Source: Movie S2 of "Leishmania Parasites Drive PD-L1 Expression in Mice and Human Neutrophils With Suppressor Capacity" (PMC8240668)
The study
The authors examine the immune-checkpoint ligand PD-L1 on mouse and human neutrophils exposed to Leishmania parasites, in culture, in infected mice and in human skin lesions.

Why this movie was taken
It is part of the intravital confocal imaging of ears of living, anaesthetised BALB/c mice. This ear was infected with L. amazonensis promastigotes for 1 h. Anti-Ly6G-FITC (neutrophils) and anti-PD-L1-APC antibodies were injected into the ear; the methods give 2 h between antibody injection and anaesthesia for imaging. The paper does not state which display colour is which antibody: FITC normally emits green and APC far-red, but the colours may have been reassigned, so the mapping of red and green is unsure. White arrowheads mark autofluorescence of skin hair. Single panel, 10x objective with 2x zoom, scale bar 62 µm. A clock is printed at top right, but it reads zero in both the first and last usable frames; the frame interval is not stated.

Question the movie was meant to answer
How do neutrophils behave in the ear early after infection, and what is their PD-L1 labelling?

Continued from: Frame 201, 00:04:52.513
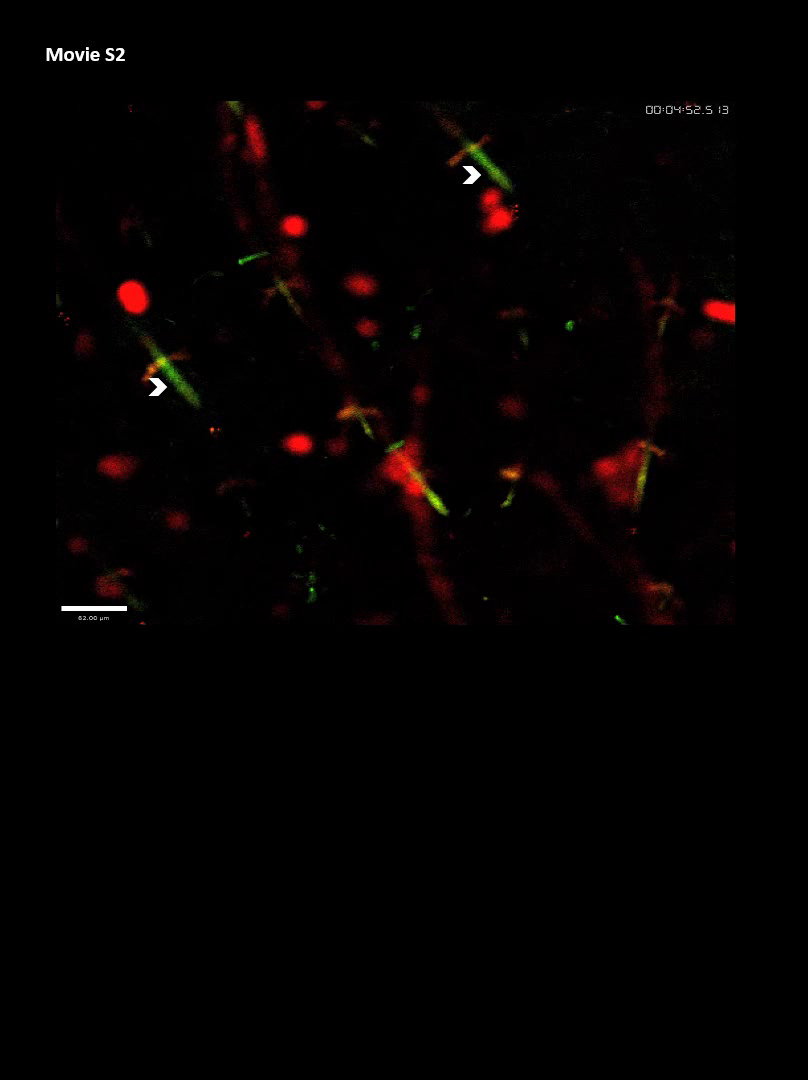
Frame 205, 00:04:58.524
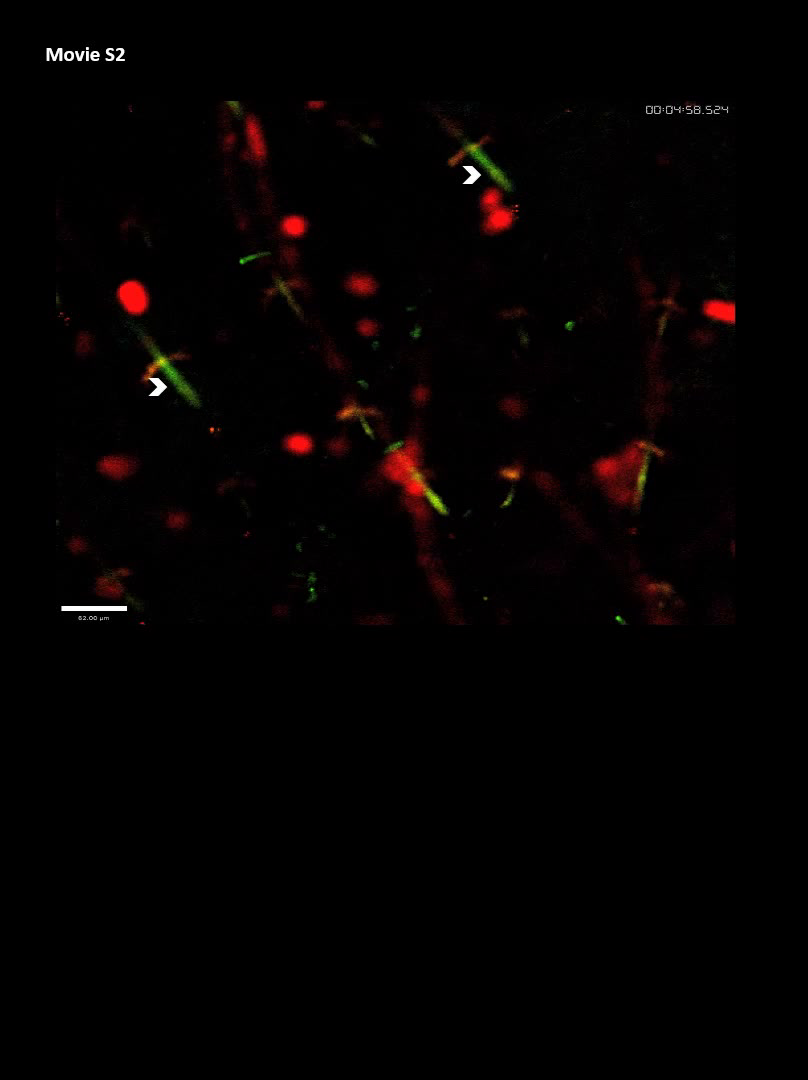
A neutrophil is probably being carried or rolling through a small vessel, another transit caught in several steps. A short elongated body, absent from this place at 4:52, lies beside the band leading to the central follicle at 4:54. By 4:56 only a very faint streak remains farther along, and by 4:58 a compact body sits just above the forked hair. The three positions are nearly collinear and evenly spaced, about 50 µm in 4 s or 12–13 µm/s, favouring one cell over exchange. A faint curved streak farther back at 4:52 may be the same cell on its way in. The speed is far above crawling yet slower than free capillary flow is generally known to be, and below the 57 µm/s mean rolling speed reported in normal mouse ear venules (PMC7700516), so slow selectin-mediated rolling or squeezing through a tight capillary would fit.

The path crosses the band instead of following it, so that band need not mark this cell's vessel. The traveller shows no visible presumed PD-L1 signal. The other cells hold or barely creep, and the bodies left in the lower file persist without attracting a swarm.

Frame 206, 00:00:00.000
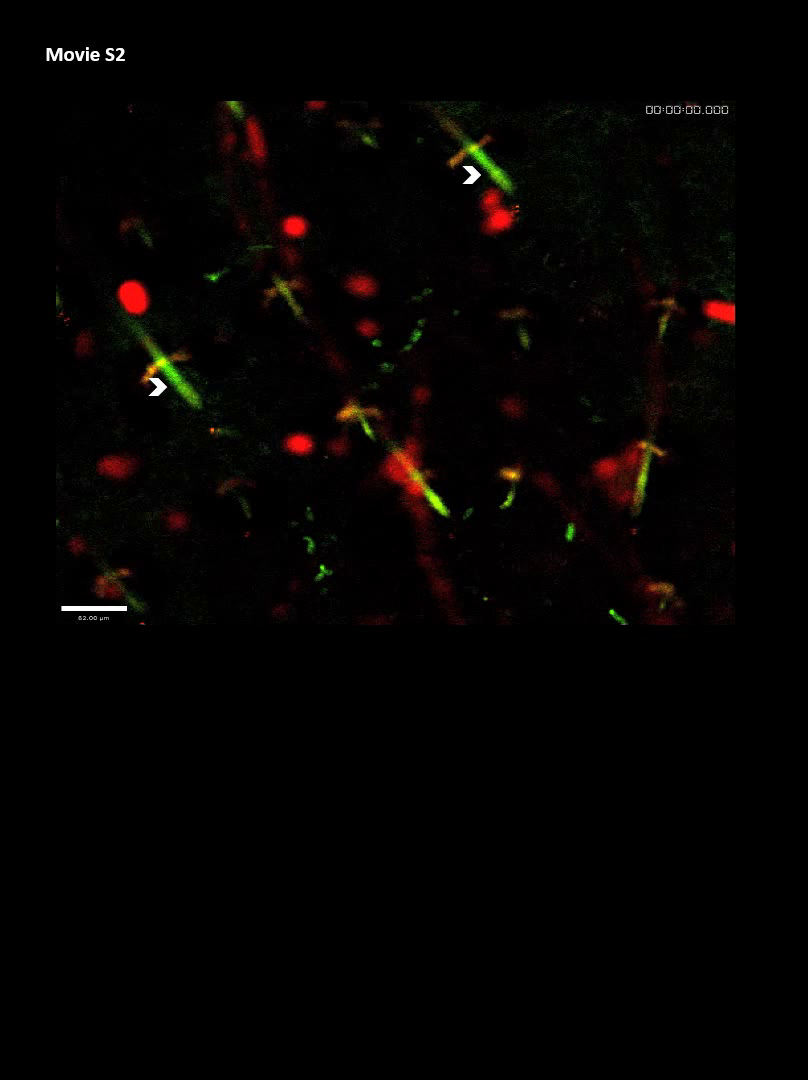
The infection has not reversed: the clock has returned to zero and the opening arrangement is back, so the recording has restarted and this jump is not cell movement. The useful comparison is start against end.

Over those five minutes, neutrophils exchange positions individually without swarming. The oval cell between the follicles is gone by the end, while a compact lodged cell and one beside the central large body are new. In the lower file, one neighbour has crept into the lodged group, which also gained and then lost label in sudden steps. The elongated upper cell, forked at the start, can be followed throughout and covers roughly 40 µm, about 8 µm/min, matching the median reported for neutrophils in infected mouse connective tissue (PMC2645696) and fitting actin-driven crawling alongside the faster, probably vascular transits.

The large rounded bodies keep their places throughout, again favouring resident or glandular tissue. The hairs lose about a third of their brightness in the Ly6G channel, while the large bodies lose little in the other and nothing shifts, so bleaching explains steady dimming better than focus drift; it does not explain abrupt relocations. No free-lying neutrophil shows visible presumed PD-L1 signal at either time; weak surface expression remains possible.

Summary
In the infected ear dermis, small Ly6G-labelled neutrophils behave as individuals among fixed follicles and large stationary bodies. Some creep: the elongated upper cell, forked at 0:00, slender by 1:40 and still advancing at 4:52, covers about 40 µm, roughly 8 µm/min, near the median reported in infected mouse connective tissue (PMC2645696). This suits actin-driven protrusion with myosin-driven rear retraction, processes not labelled here.

Others hold for tens of seconds, then move abruptly. One lodged cell can be followed through 2:26, 2:28, 2:30 and 2:32 at about 13 µm/s; other transits (1:48–1:56, 2:08–2:10, 3:14–3:18, 3:30–3:38, 4:54–4:58) run at about 12–50 µm/s if each is one cell. Passing cells vanish from one track at 0:26 and 1:36, just as the lodged group in the lower file gains about 90% and 45% in Ly6G signal. That group rounds by 2:58, separates into touching bodies by 3:10, is joined by a creeping neighbour by about 3:50, and loses nearly 40% of its signal at 4:24 as one cell apparently leaves. No swarm forms. The final zero-clock frame is a restart.

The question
Behaviour is partly answered. Neutrophils creep, reshape, lodge and probably travel in vessels, without swarming (compare 0:00, 1:40, 2:58 and 4:52; transits at 2:26–2:32 and 4:54–4:58). Without vessel, parasite or uninfected comparison signals, their location and any response specific to Leishmania remain unproven.

For PD-L1, the free-lying mobile cells show no convincing signal in any frame; overlap occurs mainly on autofluorescent hairs or the central large body. Bright cells carry a weak second-channel signal roughly proportional to their Ly6G, which fits bleed-through but does not exclude low surface labelling. The channel assignment is supported by companion recordings whose arrows mark circulating PD-L1-negative neutrophils. Five minutes cannot test induction.

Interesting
First, cells alternate between lodging and abrupt relocation (1:48–4:58). This could be patrolling of inflamed capillaries before extravasation, or mechanical trapping in narrow ones. The speeds lie at or below the 57 µm/s mean rolling speed reported in normal mouse ear venules (PMC7700516), apart from the uncertain 0:26 pairing at about 70 µm/s. I am fairly confident of vascular transit, less so of some cell identities. A dextran or CD31 vessel label, faster z-stacks, and blocking of selectins or β2 integrins would test it.

Second, one site repeatedly catches and releases label: sudden gains at 0:26 and 1:36, a sudden loss at 4:24. I favour a narrow vessel or adhesive spot holding a few cells, with moderate confidence; cells changing focus or a dying cell could contribute. A vessel label with z-stacks, plus a death marker and DNA dye, would separate these, and fluorescent parasites would show whether they lie there.

Third, the strongest presumed PD-L1 signal lies in large bodies that never move. They could be gland cells, macrophages that took up antibody, or autofluorescence. Confidence in immobility is high, in true PD-L1 low. Isotype antibody, unstained and PD-L1-deficient ears, with macrophage and sebocyte markers, would tell.

